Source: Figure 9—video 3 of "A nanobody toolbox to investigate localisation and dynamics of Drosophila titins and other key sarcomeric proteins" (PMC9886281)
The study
The authors make nanobodies (small single-chain binders) against domains of Drosophila sarcomere proteins, including the titin homologs Sallimus (Sls) and Projectin, and test them in fixed muscles and as fluorescent fusions expressed in living animals.

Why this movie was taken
It is a fluorescence recovery after photobleaching (FRAP) experiment in body muscles of an intact, ether-anaesthetised third-instar (L3) larva. Muscles express Sls-Nano2-NeonGreen under Mef2-GAL4; this nanobody was raised against Sls-Ig13/14, near the N-terminus of Sls. The single grey channel is NeonGreen; the paper says the stripes mark Z-discs. Spinning disc confocal, 60× objective, one panel. Frames labelled 'prebleach' come first, then a white square indicates the area bleached with a 488 nm laser. One z-stack was taken each minute after bleaching for about 30 min, and one plane per stack is shown; the last printed time is 29 min. The larva moves slightly, so the field shifts. No scale bar is visible in the frames supplied.

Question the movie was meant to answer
Does nanobody fluorescence change in the bleached area over about 30 min, and if so how much and where?

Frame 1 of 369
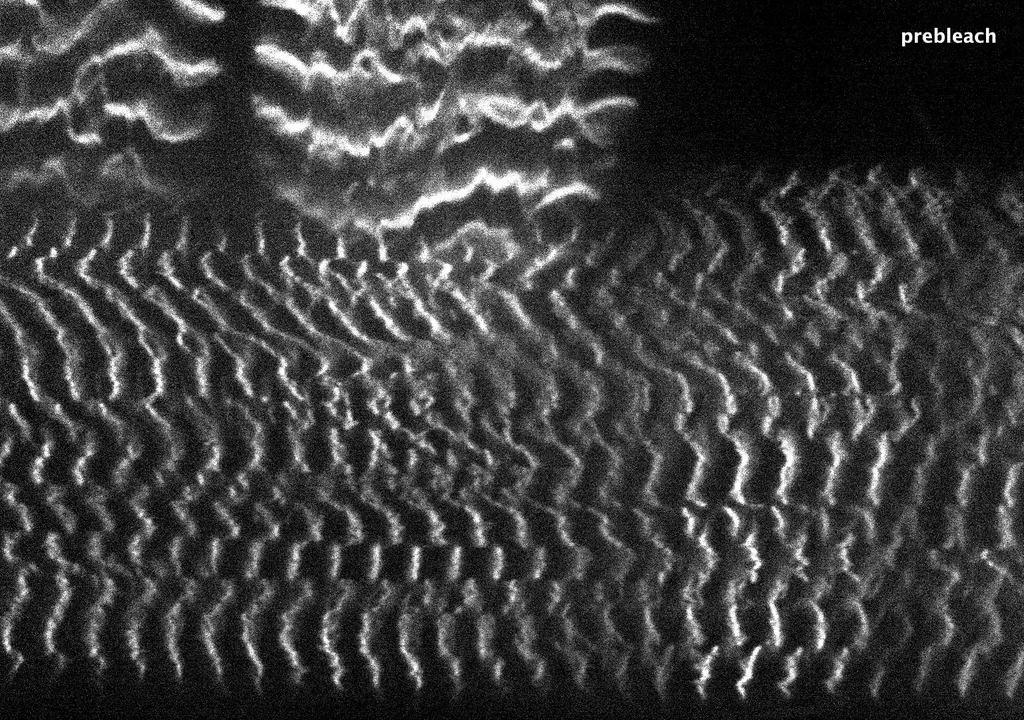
These are body-wall muscles of a living larva, each fibre a single multinucleate cell packed with sarcomeres, the contractile units that run from Z-disc to Z-disc. Z-discs anchor thin actin filaments; myosin thick filaments lie between them, and Sls, a titin homolog, is known to have its N-terminus at the Z-disc and to extend across the I-band toward the thick filament, acting as an elastic link. Sls-Nano2-NeonGreen binds Ig13/14 near that N-terminus, so it should mark the Z-disc.

The frame fits this: the nanobody is concentrated in regularly repeated stripes, with only a weak haze between them, so most of the visible pool appears bound. One large fibre carries stripes crossing its long axis, and neighbouring fibres run nearly at right angles to it. Stripes bend and step where neighbouring myofibrils are out of register or, probably, where the optical plane cuts them obliquely.

The muscles are intact and unbleached, giving the baseline. Bleaching will destroy fluorescence locally without removing the protein, so any return must come from unbleached nanobody entering. That could mean nanobody exchanging on stable Sls, Sls itself exchanging, or newly made nanobody; little return would suggest that both the Sls and its bound nanobody are stably held.

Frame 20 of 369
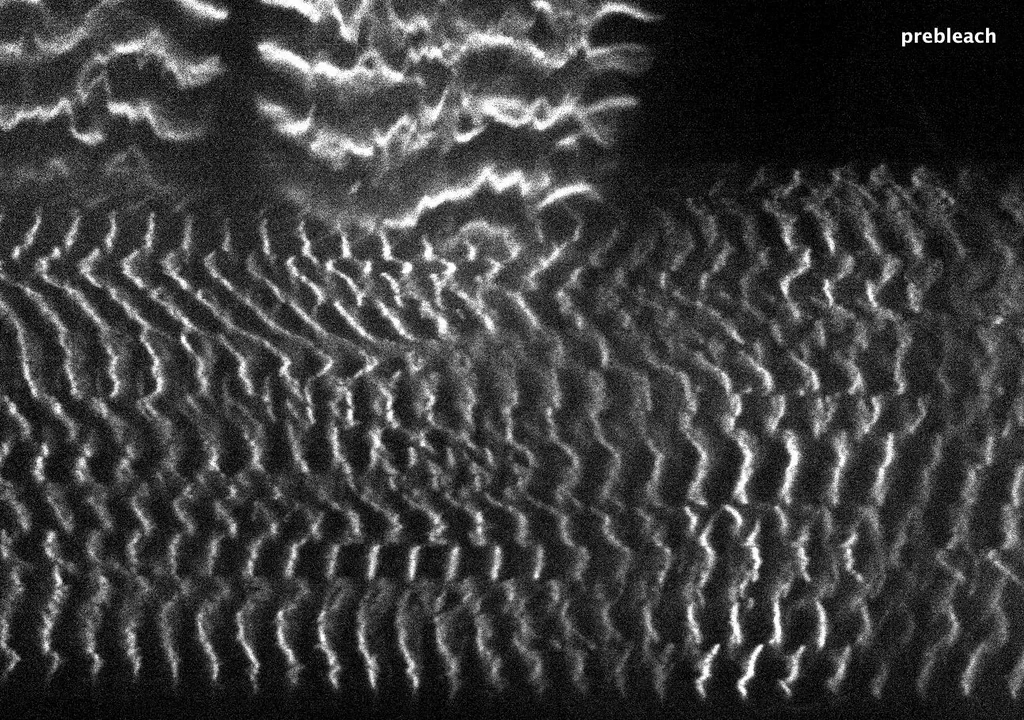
The muscles remain at rest and unbleached, and Sls-Nano2 stays concentrated at the Z-discs. Neighbouring Z-discs keep the same spacing to within about 1% along the large fibre, so its sarcomeres have neither shortened nor stretched appreciably, consistent with anaesthesia suppressing contraction.

Some myofibrils shift along the fibre by only a small fraction of a sarcomere, and not all by the same amount. A few Z-disc segments sharpen or blur as they do so. This is probably slight tissue movement and a small change in the optical plane, since the bends and steps in the stripes persist.

The baseline is nearly steady, with no sign of nanobody leaving the Z-discs. Fluorescence falls by only about 1–3%, in the large fibre and in the crosswise fibres alike, so this is probably slight imaging fade and not unbinding in one muscle. It also shows how much a stripe can vary without bleaching, so small, patchy brightness changes later should not be read as exchange of nanobody or Sls.

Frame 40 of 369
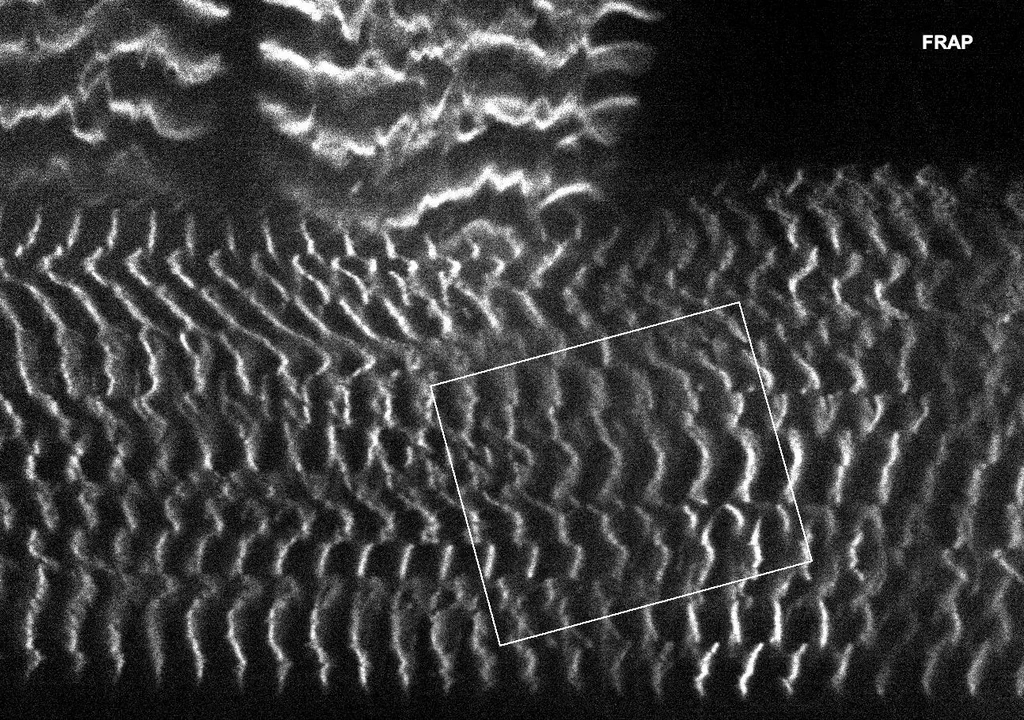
The Z-discs chosen for bleaching still carry their full load of fluorescent Sls-Nano2. The FRAP square now outlines a patch of the large fibre, but the stripes inside it are about as bright as before and continue across its edges, so no loss of signal is visible yet. The patch spans about seven or eight successive Z-discs and many neighbouring myofibrils but not the whole fibre, leaving unbleached Sls-Nano2 in the same cell as a possible source for recovery.

The fibre itself is not perfectly still. Z-discs to one side of the patch creep steadily away from it, those on the other side shift slightly the opposite way, and the crosswise fibres stay put. This suggests sarcomeres lengthening by only a few percent, probably through relaxation or a passive pull, with Sls likely among the elastic elements being strained. The unequal shifts between myofibrils also suggest slight shear, so later comparisons should follow individual Z-discs.

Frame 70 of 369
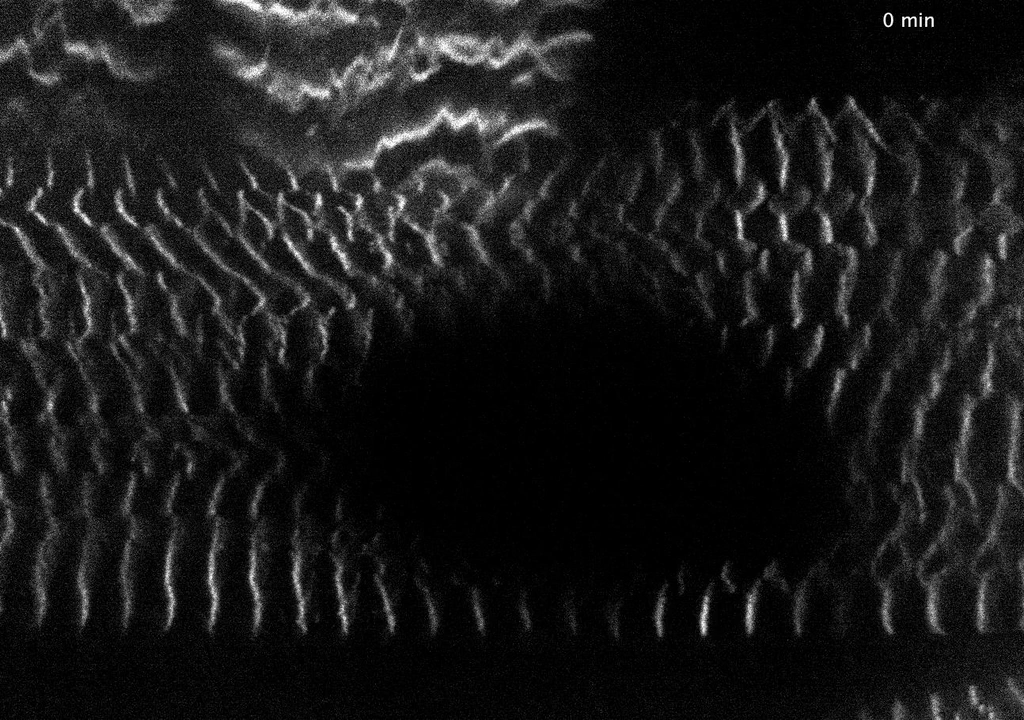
The Z-discs of the large fibre have lost fluorescent Sls-Nano2 across the bleached zone. Stripes and the weak haze between them are both dark, so bound nanobody and any mobile pool there were bleached together. The proteins are presumably still in place: the spared Z-discs along the fibre's edge run past the dark zone in unbroken order. There they stand about 6% further apart than just before bleaching, and other parts of the fibre changed less, so these sarcomeres have been stretched a little further, probably by relaxation or the body wall's movement, and have not contracted.

Allowing for the larva's shift, the loss reaches one or two sarcomeres beyond the square along the fibre, with partly dimmed Z-discs at its borders. Scattered laser light, movement during bleaching, or exchange of mobile nanobody could each contribute. Distant Z-discs and the crosswise fibres also look dimmer, and other stripes are newly sharp, so the plane or the display has changed as well; unbleached sarcomeres in these later frames are the fairer reference.

No refilling is evident at 0 min. Free nanobody, being small, would be expected to diffuse in within seconds to minutes, so the dark interior fits a small free pool, though the delay after bleaching is unknown and a weak residue may lie below the image's black level.

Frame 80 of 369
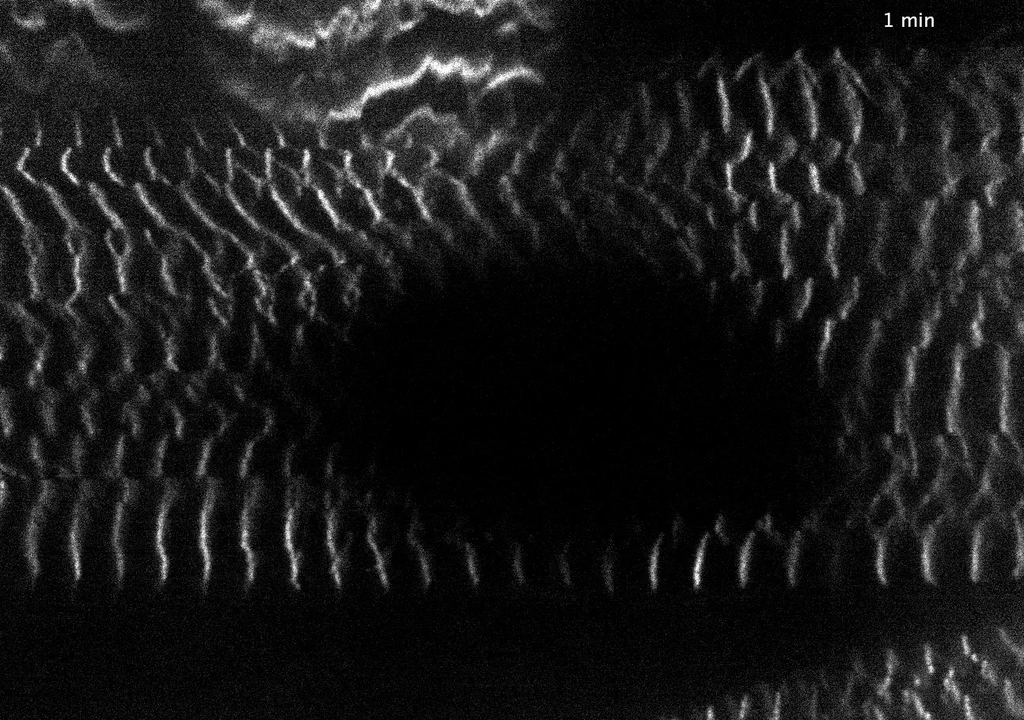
Sls-Nano2 has not measurably refilled the bleached Z-discs after one minute. The interior of the dark zone shows neither stripes nor haze, and the partly dimmed Z-discs around it, including those along the fibre's edge, remain about as dim as before. The muscles have drifted together while Z-disc spacing stays nearly constant, so the sarcomeres have not contracted. Small changes in sharpness near the border probably reflect a slightly different optical plane, not nanobody arriving.

This strengthens the case for a small free pool: a protein of this size should travel several sarcomeres in a minute, so an abundant mobile pool should already have brought some haze in from the border. Bleached nanobody presumably still occupies the Ig13/14 sites, so stripes can return only as it unbinds, or as Sls itself is replaced. Neither has happened fast enough to see, but one minute cannot exclude slower exchange.

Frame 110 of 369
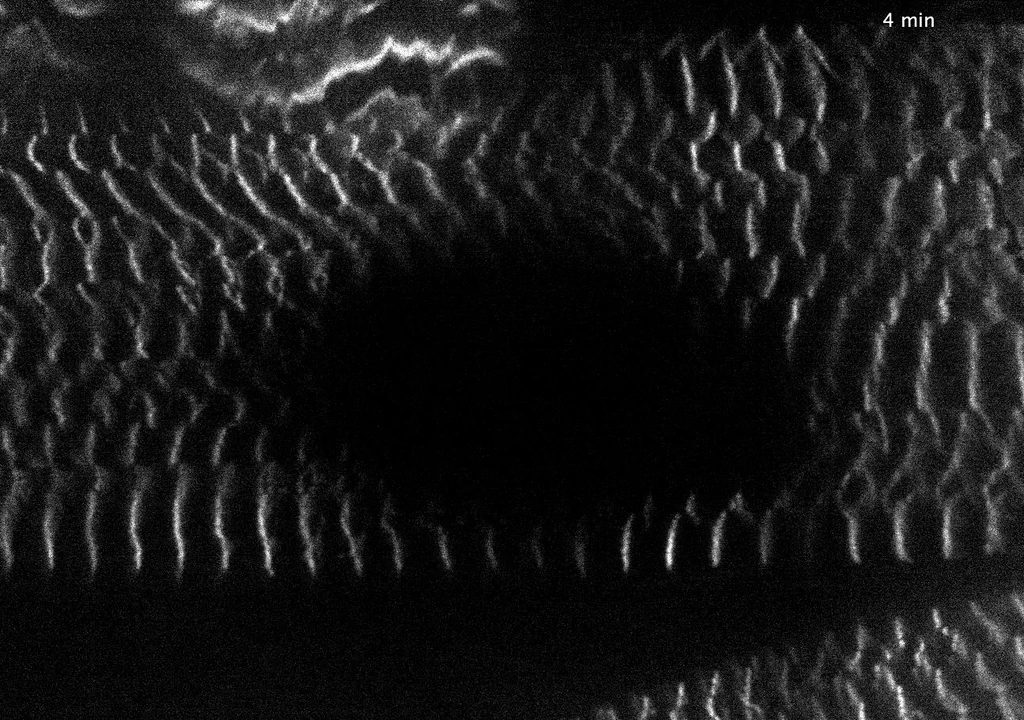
Sls-Nano2 is still held on its Z-discs four minutes after bleaching, with no clear exchange between bleached and unbleached sarcomeres. The centre of the dark zone has regained neither stripes nor appreciable haze. The same partly dimmed Z-discs still mark its border, and those along the fibre's edge are no brighter relative to their unbleached neighbours. The muscles drift together at near-constant Z-disc spacing, so the sarcomeres stay relaxed and the dark patch moves with them.

The nearly unchanged border is informative: nanobody hopping between neighbouring Z-discs should brighten the outermost bleached ones first and blur the edge inward, and this is not evident. Most nanobody therefore probably stays bound, or rebinds on the same Z-disc, for several minutes, on Sls that is itself not being replaced that fast. Newly made nanobody would contribute little so soon, since it must be translated and its NeonGreen must mature. Slower turnover, or a faint recovery near the camera noise, remains possible.

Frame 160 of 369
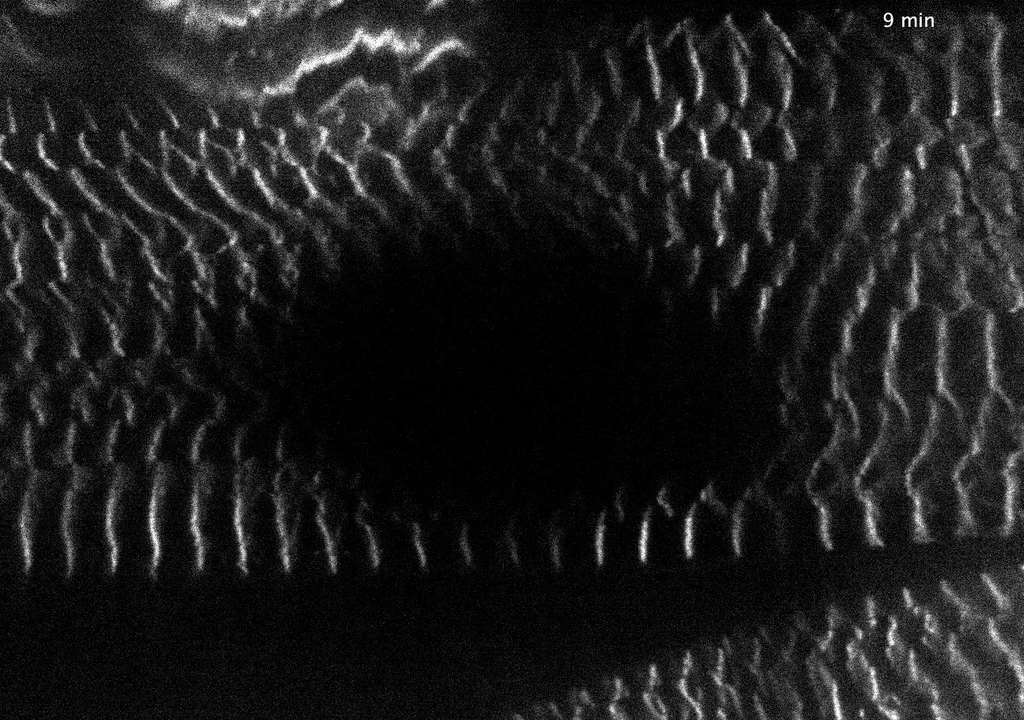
Sls-Nano2 remains largely confined to its own Z-discs nine minutes after bleaching. The centre of the dark zone has regained no clear stripes and almost no haze. The partly dimmed Z-discs along the fibre's edge and flanking the dark zone keep their brightness ranking, with bright neighbours only a sarcomere or two away. Two to three sarcomeres inside one flank, very faint Z-discs are just emerging, with about 5% of the contrast of unbleached ones, up from about 3–4% at 4 min. That is too little, with the plane still shifting, to call recovery yet.

The border is the most sensitive test. A nanobody unbinding deep in the zone would probably be replaced by another bleached one from nearby, so a dark centre alone says little about unbinding. At the border, rapid exchange between Z-discs, with a half-time of a few minutes, should by now have lifted the dim ones clearly, and it has not. Some of their dimness may reflect depth in the optical plane, so its constancy over time is the better evidence. Sls is therefore probably anchored stably at the Z-disc, with nanobody either staying bound or rebinding where sites are dense.

The muscles shift and tilt together, mainly before 6 min, and Z-disc spacing changes by only about one percent, so the sarcomeres remain relaxed.

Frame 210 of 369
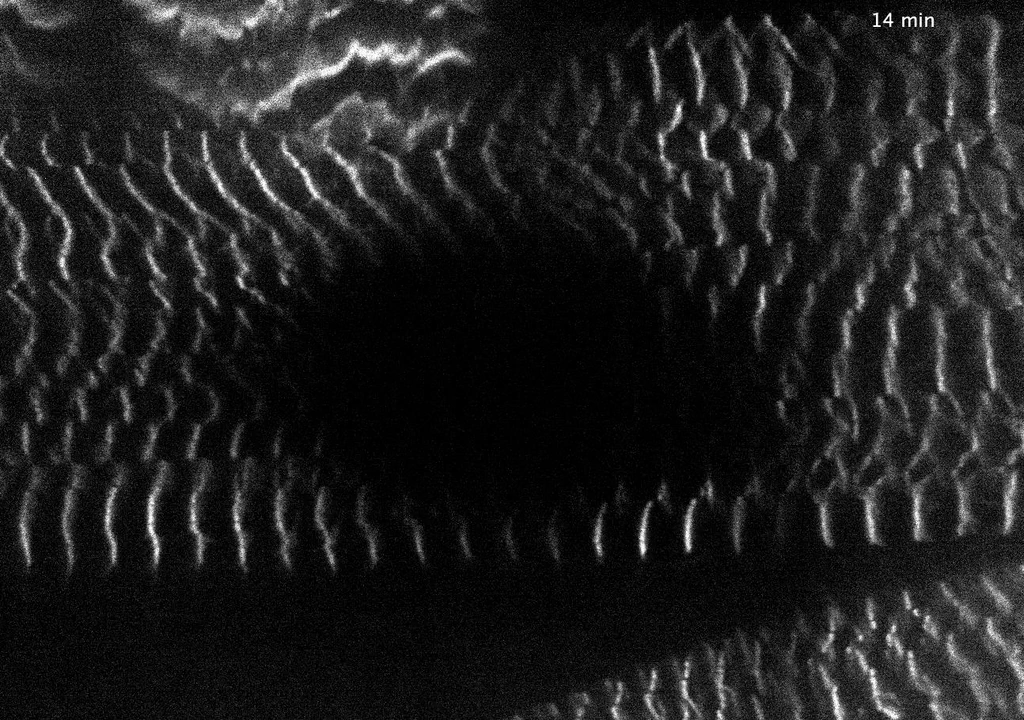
Sls-Nano2 still shows no substantial exchange into the bleached Z-discs at 14 min. The centre of the dark zone has no clear stripes and almost no haze. Along the fibre's edge, the dimmest Z-discs stay dim beside bright ones a sarcomere or two away, so retention on individual Z-discs now appears to hold for longer.

The most obvious change lies on one flank, where branched or looped Z-disc profiles gradually become smoother, more continuous lines, mostly by 12–13 min. This also happens well away from the bleached zone, while the opposite flank changes less. A slow tilt or shift of the fibre, bringing different myofibril layers into the optical plane, is therefore more likely than Z-discs rebuilding or gaining nanobody.

Just inside the opposite border, the faint Z-discs have strengthened from about 5% to 6% of the contrast of unbleached ones, while their unbleached neighbours gained hardly any. This could be slow local recovery, but with the plane changing, a less-bleached depth coming into view would look the same. Z-disc spacing stays nearly constant, so the sarcomeres remain relaxed.

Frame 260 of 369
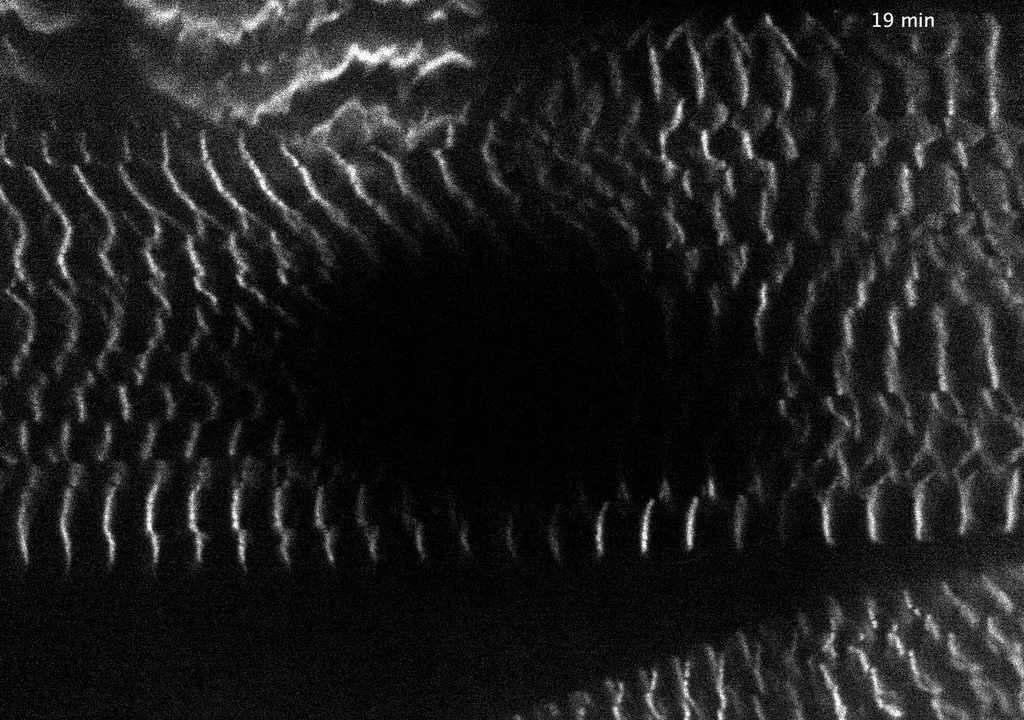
Sls-Nano2 now seems to be returning to the outer bleached sarcomeres, though only faintly. Two to three sarcomeres inside one border, Z-disc contrast has crept from about 6% to 8% of that of unbleached Z-discs, and it rises slightly inside the opposite border too. The stripes lie in line with the spared Z-discs along the fibre's edge. The centre is still nearly empty, with Z-disc contrast near 1%, and along the fibre's edge the dimmest Z-discs remain dim one sarcomere away from bright ones.

Unbleached Z-discs keep about the same brightness, so imaging fade is unlikely to be hiding a substantial recovery. They also change shape much less than between 9 and 14 min, which makes a shifted optical plane a weaker explanation, although a slow creep into less-bleached layers is not excluded. Slow arrival of nanobody from neighbouring sarcomeres, or new nanobody and Sls, would each brighten Z-discs this way.

Z-disc positions and spacing barely change, so the sarcomeres remain relaxed. The persistent contrast means that most nanobody is still retained on stably anchored Sls, with any turnover very slow.

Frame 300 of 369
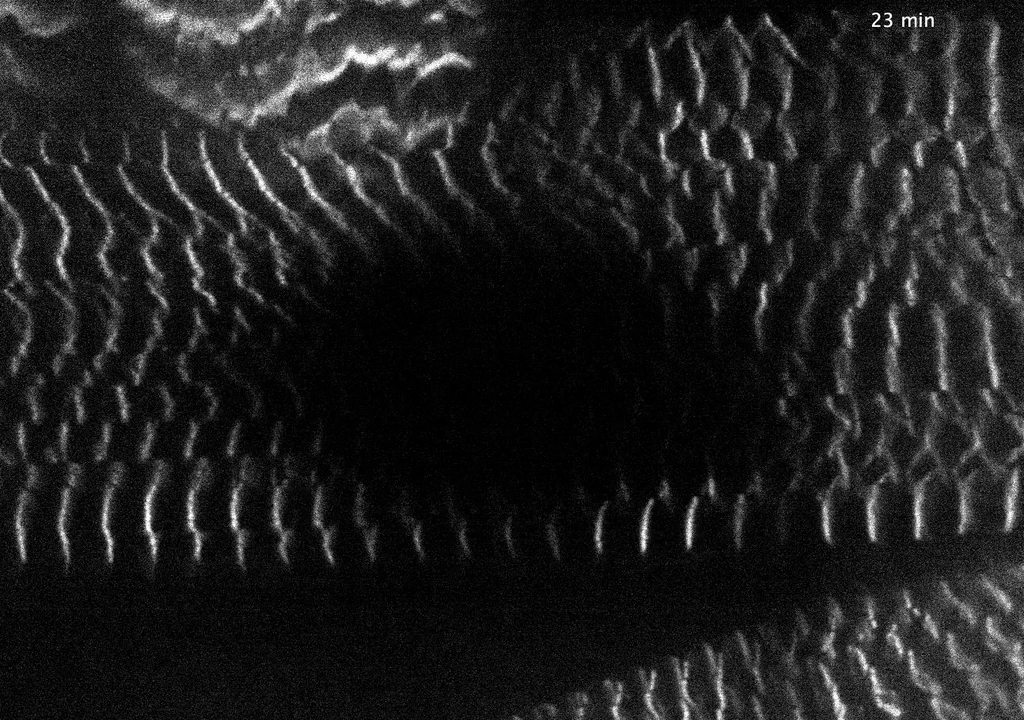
Sls-Nano2 shows little further net movement into the outer bleached sarcomeres by 23 min. The faint Z-discs inside the brighter border hold at about 8% of unbleached contrast, varying slightly from minute to minute. Those inside the opposite border gain a little, and traces of stripes toward the centre reach only 1–2%. Along the fibre's edge dim Z-discs remain beside bright ones.

Unbleached Z-discs keep their shape and brightness over these minutes, and the faint stripes persist in the same places. They are therefore labelled Z-discs and not noise, but whether they refilled or lie in a less-bleached layer cannot be settled from one plane. The weak haze in the dark zone says less, because haze also rises outside the bleached area. Z-disc spacing only fluctuates slightly, showing relaxed sarcomeres.

For Sls, the simplest reading is still that little is replaced or moved between sarcomeres within 23 min. Because nanobody can rebind nearby, the persistent contrast measures slow transfer between Z-discs and not each bond's lifetime.

